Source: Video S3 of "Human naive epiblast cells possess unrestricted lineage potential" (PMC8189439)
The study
The authors ask which cell lineages human naive pluripotent stem cells, and the epiblast of the late human blastocyst, can still form, and how signalling inhibitors affect that choice.

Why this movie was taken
It belongs to the experiments on donated human embryos. Frozen blastocysts (E5 or E6) were thawed and generally cultured for 24 h until fully expanded. The outer layer (trophectoderm) was removed by immunosurgery, and the isolated inner cell mass (ICM) was plated intact on a laminin 111-E8-coated dish. The medium is N2B27 with PD0325901 (PD, MEK/ERK inhibitor), A83-01 (A83, blocks Nodal/activin receptor signalling) and LDN-193189 (LDN, BMP receptor inhibitor). Single panel, greyscale transmitted light, with no fluorescent marker visible. The printed clock runs from 00:00 to 47:00 h over 48 frames, so about one frame per hour. A white scale bar is shown; its length is not stated.

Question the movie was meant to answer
How does an isolated human ICM behave on the dish over about two days with PD and A83 when BMP signalling is also blocked, and do its shape, area, edges or surrounding cells change?

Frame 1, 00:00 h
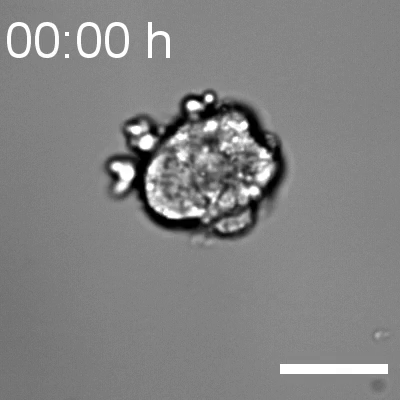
The inner cell mass of a human blastocyst holds epiblast, which would form the embryo proper, and, increasingly as the blastocyst matures, hypoblast, the future yolk sac lining. Normally a sealed trophectoderm encloses it and pumps in fluid to make the blastocoel. Immunosurgery has killed that layer with antibody and complement, so any new outer epithelium would have to come from the ICM's own cells or from surviving trophectoderm. Laminin 111-E8 offers integrins a surface for attachment and spreading. PD blocks ERK signalling, which in other work helps restrain naive human cells from trophectoderm fate; A83 blocks Nodal/activin signalling, which helps sustain the epiblast. LDN adds the test of whether the cells' response also needs BMP.

At plating the ICM is still a compact, rounded clump. Cell-cell adhesion and cortical tension probably hold it together, giving a smooth contour along one flank, while the opposite flank is lumpier, with one lobe bulging out. No flat cells or lamellipodia reach onto the laminin, so spreading has not begun, and no clear fluid cavity is visible. The highly refractile round bodies on its edge are probably lysed trophectoderm remnants or dying cells. Without markers, epiblast, hypoblast and residual trophectoderm cannot be told apart.

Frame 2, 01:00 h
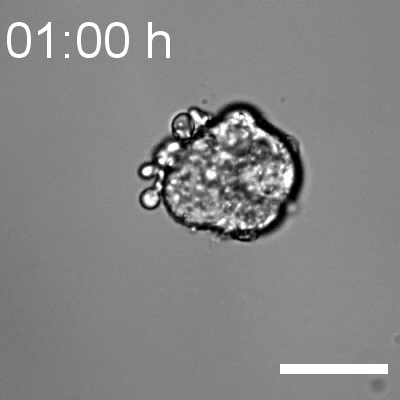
The ICM is rounding into a single mass: the lobe that bulged from its lumpier flank no longer stands out, and only a small rough patch remains at the edge there. Cells at that lobe have probably been drawn in as cadherin contacts enlarge and cortical actomyosin pulls the surface smooth, much as embryonic cell aggregates compact elsewhere. The opposite side now carries a broad, shallow bulge, so the clump may instead have rolled, hiding the lobe; its shift across the dish, by about a sixth of its own width, would fit weak attachment at this stage.

Its outline is no larger than at plating, within about 2% in area, so nothing points to spreading, and no flat cell margin reaches onto the laminin; the starting frame was also less sharply focused. The round bodies still cling to one flank, and one now has a thin rim and pale interior, as expected of a swollen, dying cell or bleb. No cavity is visible, and an hour is too short to judge the effect of BMP blockade.

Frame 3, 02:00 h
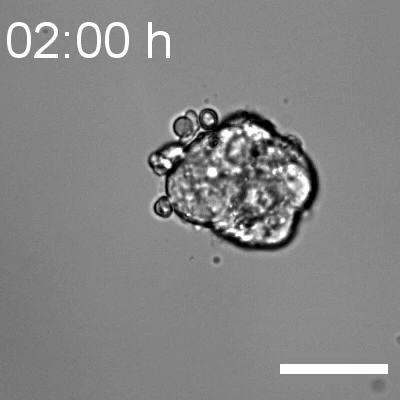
The ICM is changing shape again rather than continuing to round up. The cells on the flank away from the round bodies now bulge as a broad lobe, set off by a notch on each side, and the whole mass is about a tenth longer along that axis. My earlier reading of steady compaction therefore looks too strong: surface tension and adhesion are probably still fluctuating as cells shift within a soft, weakly attached aggregate, though rolling could also contribute. Rounded outlines that may be individual cells are easier to see inside, but a change in focus could explain this. The margin is still thick and steep around the new lobe, with no lamellipodia on the laminin, so the elongation is not yet true spreading.

The attached round bodies have rearranged and several have lost their bright contents, becoming pale or evenly grey. This fits dying trophectoderm cells or blebs whose membranes are becoming leaky. There is still no clear cavity, and nothing yet bears on BMP blockade.

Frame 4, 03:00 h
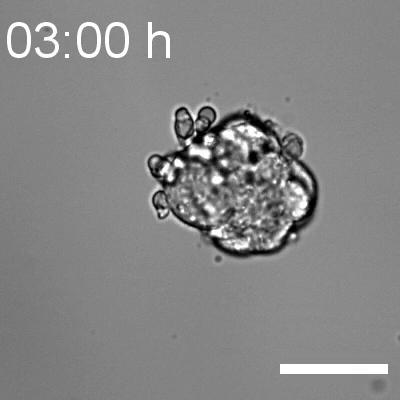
The ICM is still remodelling as a cohesive aggregate rather than spreading. The lobe away from the round bodies has become broader and flatter, and the notch between it and its neighbour is shallower, probably because surface cells are shifting as cortical tension and adhesion rebalance. The overall footprint has barely grown, and no thin lamellipodia reach onto the laminin.

On another flank, a pale crescent now lies beneath the smooth outer margin, bounded inside by a dark line. This could be a surface cell bulging outward or a small fluid pocket; a single focal plane cannot separate these, and it is too early to call it a cavity or a new epithelium.

Just beside the crescent, on the side toward the older remnants, a pale, thin-walled body now protrudes where only a small bump broke the margin an hour ago. This is probably a swelling bleb or a dying cell being extruded. The older bodies have become paired or elongated, so cell remnants are still changing around an otherwise intact ICM. An effect of BMP blockade cannot yet be inferred.

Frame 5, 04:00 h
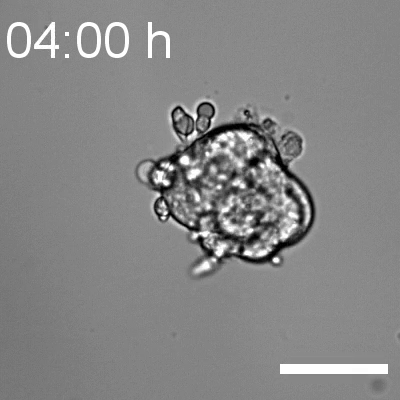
The ICM is smoothing over most of its surface while one patch becomes disrupted. The lobe away from the older round bodies has narrowed: its smooth margin on one side has given way to a ragged, refractile cluster, from which a bright, elongated body projects. This is probably a cell or large bleb being squeezed out, perhaps by dying cells. Because it lies out of focus, it is likely above or below the imaged plane, so I would not read it as a lamellipodium gripping the laminin.

The pale crescent under the opposite margin has persisted and now follows more of a smoothly rounded bulge. That favours a real structure over a focus effect, either a stretched surface cell or a narrow fluid space, but it does not show a new epithelium.

One attached remnant has rounded up and put out a clear, thin-walled bleb, while the pale body on another flank now looks granular and crumpled, as expected of a degenerating cell. The ICM's footprint is little changed, and spreading still has not begun.

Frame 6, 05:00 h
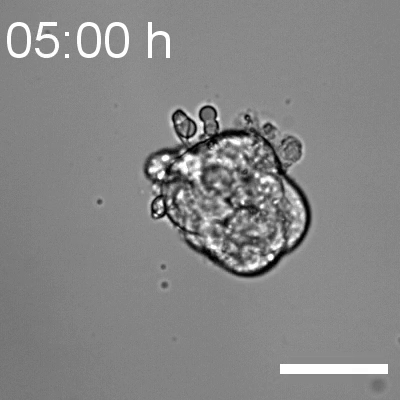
The ICM has regained a smooth surface where it looked disrupted an hour ago. The ragged cluster and its projecting body are gone, and a broad rounded lobe fills that flank. So my suggestion that dying cells were being squeezed out now looks weaker: living surface cells may have blebbed briefly and then retracted, although a detached fragment or rolling would look similar.

The pale crescent has widened into a cap with fine granules inside, bounded inwardly by a thin line. That texture favours cytoplasm of one or more stretched surface cells over a clear fluid pocket. A similar thin inner contour beneath the newly smoothed flank hints that other cells are flattening over the core, but their lineage is unknown.

The refractile body that carried a clear bleb has lost it and now forms a lobe apparently continuous with the ICM, so it may be a living cell rather than a remnant. No lamellipodia reach onto the laminin.

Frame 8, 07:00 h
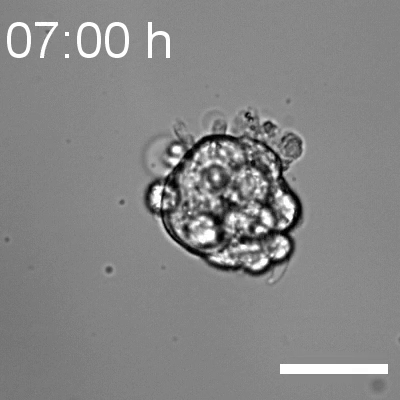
The ICM's surface cells are rounding up and separating along one flank, reversing the smoothing at 05:00. At 06:00 the mass was still a smooth ovoid with its granular cap in place. Within the next hour the cap shrank to a small bright lobe, and a deep cleft opened beside it, setting off several rounded lobes. Local cortical contraction with weakened adhesion probably drives this, through blebbing, mitotic rounding or early cell death; no division is resolved. A large rounded body inside also stands out, but focus may contribute.

The cap's collapse weakens my suggestion of cells stably flattening over the core, although the opposite margin stays smooth with a thin inner contour. The side lobe I thought continuous with the ICM gave way to a clear bleb and separate granular bodies outside the margin, so it may have been dying material after all.

Nearby remnants have faded to ghosts, consistent with lysis. A faint curved process beside the cleft looks more like an empty bleb than a lamellipodium. With the footprint little changed, spreading is not evident.

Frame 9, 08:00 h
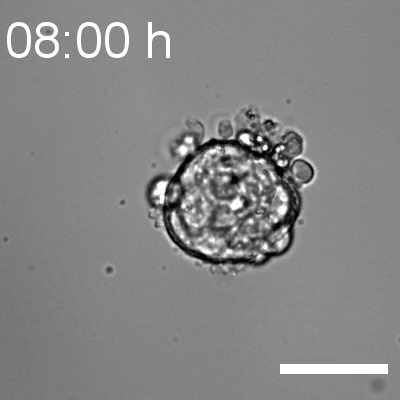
The ICM has pulled itself back into a compact, nearly round mass, largely reversing the surface separation of an hour ago. Most of the lobes have merged into a smooth contour and the deep cleft has shrunk to a short groove beside one remaining lobe. Such rapid recovery suggests that adhesion was not lost for good: cortical tension and renewed cell-cell contact probably drew living cells back in, although rolling could hide part of the cleft.

A pale rim, bounded inwardly by a thin line, is now clearer along the smooth flank, and a similar contour follows part of the opposite side. Some surface cells may therefore be flattening over the core after all, but no continuous epithelium or cavity is resolved.

Among the older remnants, new refractile bodies and a smooth, pale sphere have appeared against the ICM, probably blebs or fragments of dying cells. The faint process beside the cleft has gone. A faint, frilly granular patch now lies on the dish beneath the lower margin, over ground the ICM covered an hour ago; it could be residue left as the edge drew up or a first thin foothold.

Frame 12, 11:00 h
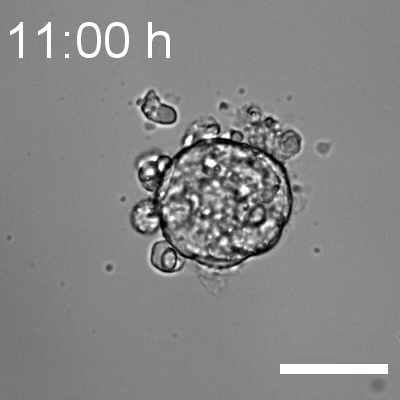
The ICM may be making its first contacts with the laminin while its surface cells seal into a smoother coat. A thin, pale fan has extended beneath the lower margin from the granular patch already present at 08:00, as a first lamellipodium might, though flattened debris remains possible. A fainter veil along a neighbouring flank is different: it lies where the ICM's own edge stood an hour earlier, before the mass moved away. It is therefore more likely membrane or residue left stuck to the dish, which still implies that some surface had touched it. The main footprint has barely grown.

The remaining lobe has merged into a nearly round contour. Along that side a pale rim became a broad crescent by 10:00, then thinned to a narrow band. Surface cells bulging and then flattening over the core would explain this, as would a small fluid pocket that emptied. A continuous epithelium is still unproven.

More blebs and dying bodies have gathered on the opposite flank. One bright sphere there became a pale, vesicle-containing ghost within two hours, consistent with lysis.

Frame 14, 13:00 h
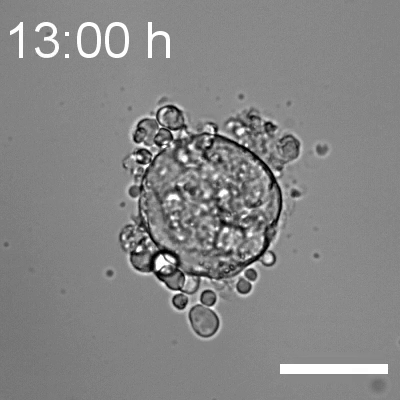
The ICM has probably begun to flatten onto the laminin. Its footprint grew by roughly a tenth, almost all in the first hour, when the outline became more angular, then it rounded again with little further gain. That is too quick for cell division. The margin away from the dish-bound debris also thinned and the interior lost contrast, as expected if cells are relaxing downward, although a lower focal plane or fluid swelling could contribute.

The pale fan I read as a possible first lamellipodium has shrunk to a faint trace, either overrun by the advancing margin or retracted, so firm grip is unproven. The whole ICM also shifted past the stationary debris, so its attachment still allows sliding or rolling, and the faint veil stays on the dish beside the flank that moved away.

On the flank that advanced, a smooth pale band now lies outside a curved inner boundary, suggesting surface cells stretched over the core; no clear cavity is resolved. New smooth spheres line several edges, and one has become intensely refractile, probably blebs or cells dying at the surface. None of this isolates an effect of LDN.

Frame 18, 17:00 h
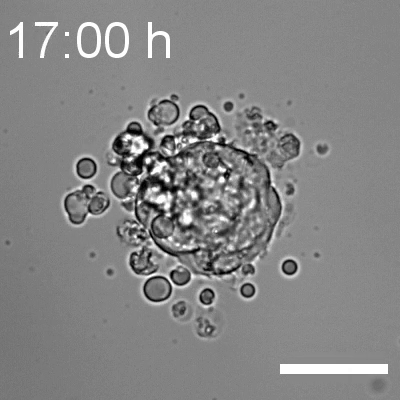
The ICM is shedding cells or large blebs from one flank while the rest stays cohesive. At 14:00 a pale, thin-walled compartment bulged from that flank; by 15:00 it was gone, and intensely refractile bodies crowded the same place, as expected if a surface cell or fluid-filled bleb collapsed and its neighbours were dying. The mass recovered a smooth outline at 16:00, but by 17:00 bright and dark patches extended onto the ICM and new spheres lay farther out, so cell loss is probably continuing. Handling damage, the inhibitors or culture stress could all cause it.

The footprint dipped by about a tenth at 15:00 and had largely recovered an hour later, so the gain of 13:00 is unsteady but not clearly lost. On the opposite flank, a pale outer layer has widened over the denser core and now ends in a notched, faintly ruffled edge. Living surface cells may be stretching or starting to spread there, but no broad sheet has formed. Several older remnants have collapsed into granular ghosts, consistent with lysis.

A small, dark-rimmed round body is now distinct within the outline near the upper margin; it could be a vacuole, an engulfed dying cell or a fragment lying over the ICM.

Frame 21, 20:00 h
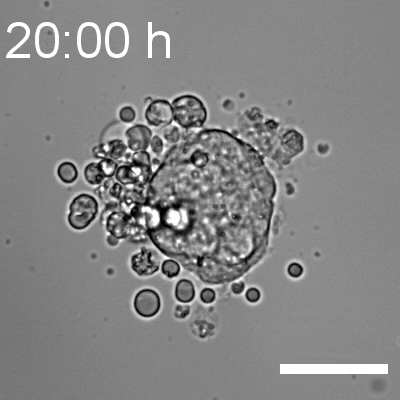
The ICM is separating its cohesive core from dying material, then sealing its surface again. By 18:00 the pale outer layer that had been widening on the flank away from the debris had broken into small lobes around an angular, indented margin, so the spreading I suggested at 17:00 did not hold. By 19:00 those lobes had given way to a broad bulge beside a sharp notch, and by 20:00 the contour was smooth. Cortical contraction followed by renewed cell-cell adhesion would explain this cycle, though rolling could contribute.

On the damaged flank, most refractile patches have left the ICM's surface or lost contrast, and the margin has withdrawn from a crowd of granular bodies, leaving two intensely bright ones. Extrusion of dying cells is likely; a thin-walled ghost nearby suggests a swollen bleb.

The ICM is now longer along one axis, with little net gain in footprint. A granular outer cap at one end probably contains stretched surface cells; no cavity or sustained lamellipodium is evident.

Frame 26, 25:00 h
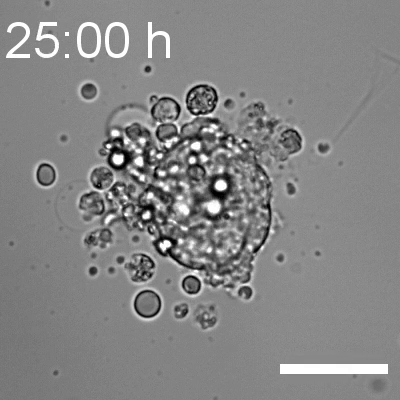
The ICM is now losing cells across much of its surface, and probably within it, rather than shedding them from one flank. At 21:00 refractile bodies appeared far from the old damaged side, and by 23:00-25:00 many were scattered over the mass. Condensed, fragmenting apoptotic cells would look like this, some perhaps engulfed by neighbours, although debris lying above or below the ICM would overlap it in the same way.

The granular end cap stayed smooth until 22:00, then broke into a ragged cluster within an hour. If it contained stretched surface cells, as I suggested, they did not survive as a stable layer, and the resealing at 20:00 was temporary. A rounded pale compartment beside it, either a large cell or a fluid pocket, also faded from view by 25:00.

By 25:00 the opposite end had become lobed too, and the coherent core was smaller, while part of one side kept a sharp margin, so some cells probably still adhere. No spreading is evident, and whether LDN, the other inhibitors or culture damage caused the loss remains open.

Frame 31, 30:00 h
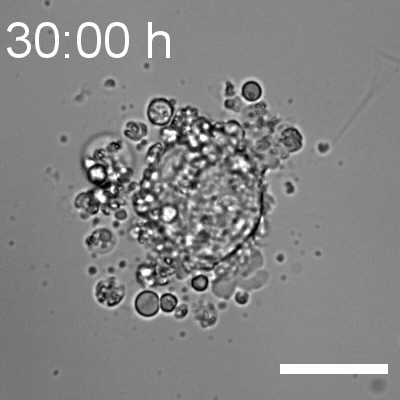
The ICM is still alive enough to pull its remaining cells together, but it keeps shedding material. From 26:00 to 29:00 its core regained a sharp, rounded margin, and by 27:00 a gap had opened between it and the main debris cluster, as cohesive cells would do when sorting away from dying neighbours. The two brightest bodies over the core lost their prominence by 27:00, and fewer remained by 30:00. My 25:00 reading of death within the mass was therefore probably overstated: some of those bodies likely lay on its surface, though engulfment or refocusing could also explain their loss.

By 30:00 the seal had failed again on the debris-facing side, where small rounded bodies, probably blebs or apoptotic fragments, lined the edge. On the opposite lower flank, smooth, pale lobes appeared at 29:00 and enlarged within an hour. Their clear, rounded form suggests large blebs, but early lamellipodia on laminin are possible. With no clear net growth in footprint, sustained spreading remains unproven.

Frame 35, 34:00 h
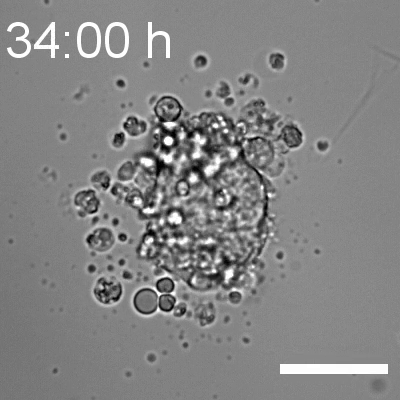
The ICM again pulls its living cells together, then loses order on the flank where dying material has collected. At 31:00-32:00 it regained a sharp, rounded margin toward the debris, as expected if cortical tension and adhesion resealed the surface. The main debris cluster moved in against it rather than sorting farther away. By 34:00 that cluster had largely dispersed, while bright refractile bodies crowded the neighbouring upper flank, so debris was probably dragged onto the ICM as fresh cells died there.

The pale lobes of 30:00 shrank within an hour or two and were gone by 34:00, as the lower margin advanced over their place. That favours transient blebs over lamellipodia, though the ICM could have overrun or absorbed them. The mass is longer, but overlying debris inflates its outline, so growth is unproven.

The ring-like body near the debris-facing flank is clear again from 31:00. It is probably the one visible since 17:00, because it keeps its size and moves only gradually, although it was lost from view at 30:00. A second ring stands out deeper in the core at 33:00-34:00. Vacuoles or engulfed apoptotic cells would fit both. A rounded, granular body emerging beside the smooth flank since 33:00 is probably a cell being extruded or a large bleb.

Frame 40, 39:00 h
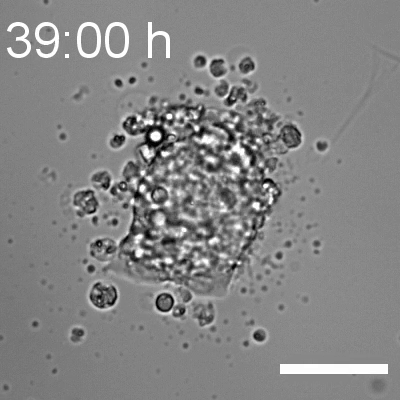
The ICM is now gripping the laminin and spreading from its lower flank, the first convincing attachment in the movie. A thin, pale fringe appeared along that margin at 35:00-36:00 and became a smoother skirt by 37:00. It narrowed to a thin rim with one small point at 38:00, then within an hour extended into flat sheets drawn out to pointed corners. The edge leading up from one corner is concave, as expected when actomyosin pulls a cell margin taut between integrin-anchored points. The angular outline argues against mere rolling or another round of blebs. These edge cells are therefore alive and motile despite BMP blockade, but their lineage is unknown and the effect of LDN needs a control. The outline is about a quarter larger than at 34:00, partly because of the sheets and perhaps of debris on the upper flank.

The opposite flank still holds dying material, though a curved core boundary re-emerged beneath it at 38:00-39:00. The granular body beside the once-smooth flank was no longer distinct by 36:00, probably absorbed, collapsed or hidden. The older ring-like body persists within the outline; the second ring was still clear at 37:00 but is indistinct by 39:00. Vacuoles or engulfed cells remain possible.

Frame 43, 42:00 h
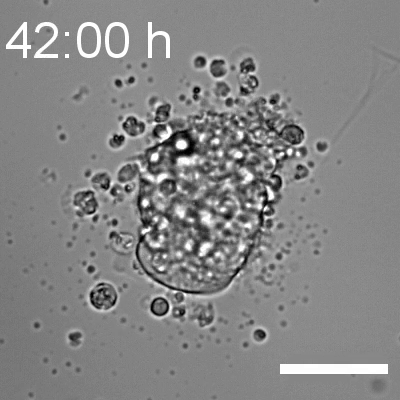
The ICM has given up its flat foothold and drawn its lower flank back into a rounded, cohesive margin. The thin skirt was still present at 40:00, but within the next hour a smooth, dark convex edge replaced it, and by 42:00 this had become a pale, bulging cap. The pointed side corner withdrew, while the lower edge stayed roughly in place as thicker cell material filled the former skirt. Edge cells probably lost integrin anchorage there and cortical actomyosin rounded them up, although the mass may also have flowed over its own lamellipodia. The spreading I described at 39:00 was therefore real but not stable, and a small notch beside the cap suggests one bulging surface cell or bleb.

On the opposite flank, the curved core boundary was sharp at 40:00 but blurred again beneath granular, probably dying material. A straight edge with a pointed corner at the neighbouring flank by 42:00 could be a new taut attachment. The ring-like body persists, now greyer. There is no clear net growth.

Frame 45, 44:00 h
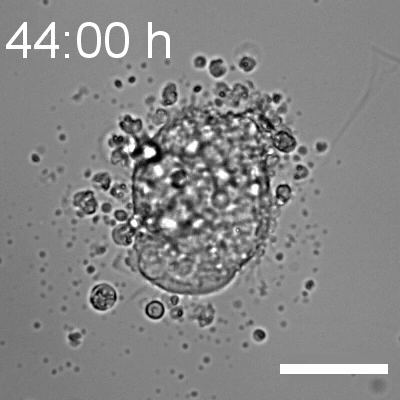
The ICM is resealing its debris-laden upper flank while its lower edge cells put out a brief new foothold. At 43:00, where the cap lost its smooth contour on one side, a thin wedge-shaped sheet lay on the laminin. By 44:00 it had shrunk to a small pointed flap and faint fine streaks lay beside both lower flanks, as retraction fibres or thin protrusions would look. The cap then regained its smooth edge and now shows pale, rounded outlines, probably individual surface cells or blebs.

A curved margin re-emerged on the upper flank by 43:00 and was more complete by 44:00. The intensely refractile body over that flank moved outward within the first hour and now sits in a notch at the margin, as expected if neighbouring cells close beneath an apoptotic body and extrude it, though it may simply have been carried along the surface. The straight, pointed edge that I thought might be a new attachment had already rounded off by 43:00, so it was not a stable anchorage.

The older ring-like body persists and a second, paler one stands out in the core, possibly the one last clear at 37:00; vacuoles or engulfed cells would fit both. The outline is about a tenth larger than at 42:00, too little to separate from debris on the upper flank.

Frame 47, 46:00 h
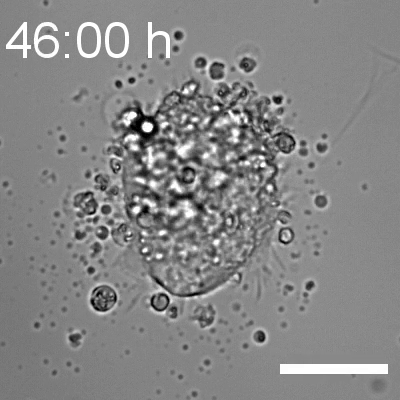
The ICM's lower edge cells grip the laminin more widely while the mass pulls into a taper above them. At 45:00 a thin, pale skirt ran from a pointed corner on the lower side opposite the main debris. By 46:00 fine straight streaks radiated from both lower flanks, longer and more numerous than the traces of 44:00. These are probably retraction fibres, left anchored as the cells withdrew, or thin new protrusions. The broad lower cap narrowed over the second hour as granular core material filled it, while its tip hardly moved, as contraction between anchored flanks would produce.

The upper flank widened and became ragged, undoing the 44:00 seal. The refractile body barely moved at first, then shifted outward beside a faint, thin-walled bleb. It remains attached, so extrusion is incomplete. The whole outline is about 15% larger than at 44:00, and its middle is wider too, so real broadening is likely, though clinging debris on the upper flank inflates the figure and flattening cannot be told from growth. The ring-like body persists in the core.

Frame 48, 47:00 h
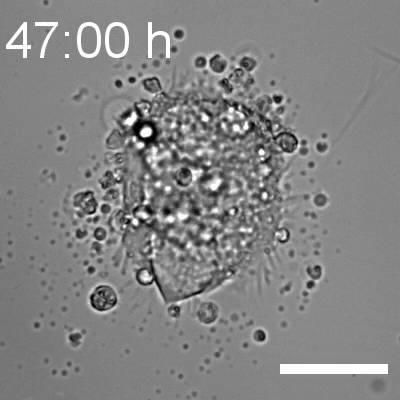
The ICM is now gripping the laminin around much of its perimeter. Fine streaks radiate from both sides and the top as well as from the lower flanks. On the lower flank nearer the refractile body, a thin, pale lobe with streaks reaches beyond the old margin, which favours new protrusions there. At the top, where the ragged edge drew in, retraction fibres fit equally well. The rounded lower tip has become a sharp corner between nearly straight edges, as actomyosin would produce by pulling against an anchored point. Above the lobe, a pale strip containing an oval outline is probably a flattened surface cell, perhaps showing its nucleus.

The upper margin is smoother again and some debris has separated from it, but the refractile body remains attached. A rounded cluster of bright granules nearby could be a fragmenting or vacuolated cell. The ring-like body persists.

After 47 h the ICM remains cohesive and motile, and its outline covers roughly twice its starting area. Most of that gain came after 34:00, together with the attachments, so flattening onto the laminin is a likely cause, with growth and clinging debris as possible contributors. No cavity is resolved. Earlier footholds failed, so lasting spreading is unproven, as are lineage and LDN's specific effect.

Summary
The isolated ICM behaved as a cohesive aggregate: adhesion and cortical tension probably drew living cells together while dying material collected outside. It began compact and rounded, amid likely trophectoderm remnants. From 01:00 to 13:00 surface lobes and pale rims formed and vanished within hours, and possible early contacts with laminin left only traces on the dish. From 14:00 refractile bodies and thin-walled blebs accumulated, first on one flank and by 25:00 across much of the mass. The core then regained a sharp margin, showing that cohesive cells survived, although shedding continued through 34:00.

Convincing spreading appeared at 35:00-39:00 as a fluctuating flat fringe with pointed corners and retracted by 42:00. A thin sheet returned briefly at 43:00, and by 46:00-47:00 fine fibres surrounded much of the perimeter. Despite transient swings, the outline was only about a tenth above its starting area at 34:00. It then grew by about a quarter by 39:00 and reached roughly twice the starting area at 47:00. Flattening, overlying debris and growth may all contribute; their shares cannot be separated.

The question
The movie partly answers it. With PD, A83 and LDN, the ICM stayed cohesive, repeatedly changed shape and ended about twice as large in outline and more angular. Its edge changed from thick and rounded (00:00, 05:00) to partly flat, with straight margins and radial fibres (39:00, 47:00). Around it, remnants and probable dead cells accumulated (17:00, 34:00, 47:00). No clear cavity or broad, stable outgrowth was resolved. Living, adhesive edge cells therefore persisted under the stated BMP blockade. In other work PD with A83 starts trophectoderm differentiation in human naive cells [PMC8189436], and LDN did not alter trophoblast formation from chimpanzee naive cells [PMC7617839], so continued spreading here would be compatible with a BMP-independent response. One unlabelled ICM cannot show its cells' lineage, whether LDN changed the outcome or whether signalling was fully blocked. Matched ICMs without LDN and lineage staining are needed.

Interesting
1. Edge cells anchored convincingly only after about 35 h, lost that foothold, then regained one, and most of the widening came in this period. They may have matured into a more adhesive cell type, or the ICM may simply have recovered from surgery. I am confident of the timing here, not of the cause. Live actin imaging, paxillin and GATA3, SOX17 and NANOG staining, and an integrin-blocking antibody could test this.

2. Pale rims and compartments repeatedly swelled and collapsed (05:00-07:00, 10:00-11:00, 14:00-15:00). They could be blebs, stretched surface cells or leaky fluid pockets, perhaps a failed attempt at an epithelial seal. Confidence is low. Confocal imaging with a membrane dye, extracellular dextran and ZO-1 staining would distinguish these.

3. A ring-like body within the outline can be followed from about 17:00 to 47:00, apart from a few hours when it was faint or lost, so it probably lasted some 30 h; a second was clear at 33:00-37:00 and perhaps again at 44:00. Living ICM cells may have engulfed apoptotic neighbours, as blastomeres do in mouse blastocysts [PMC8085119], or these may be vacuoles or overlying debris. Confidence is moderate that the first is one body, low for its nature. Annexin V, a pH-sensitive dye and z-stacks would locate and identify it.

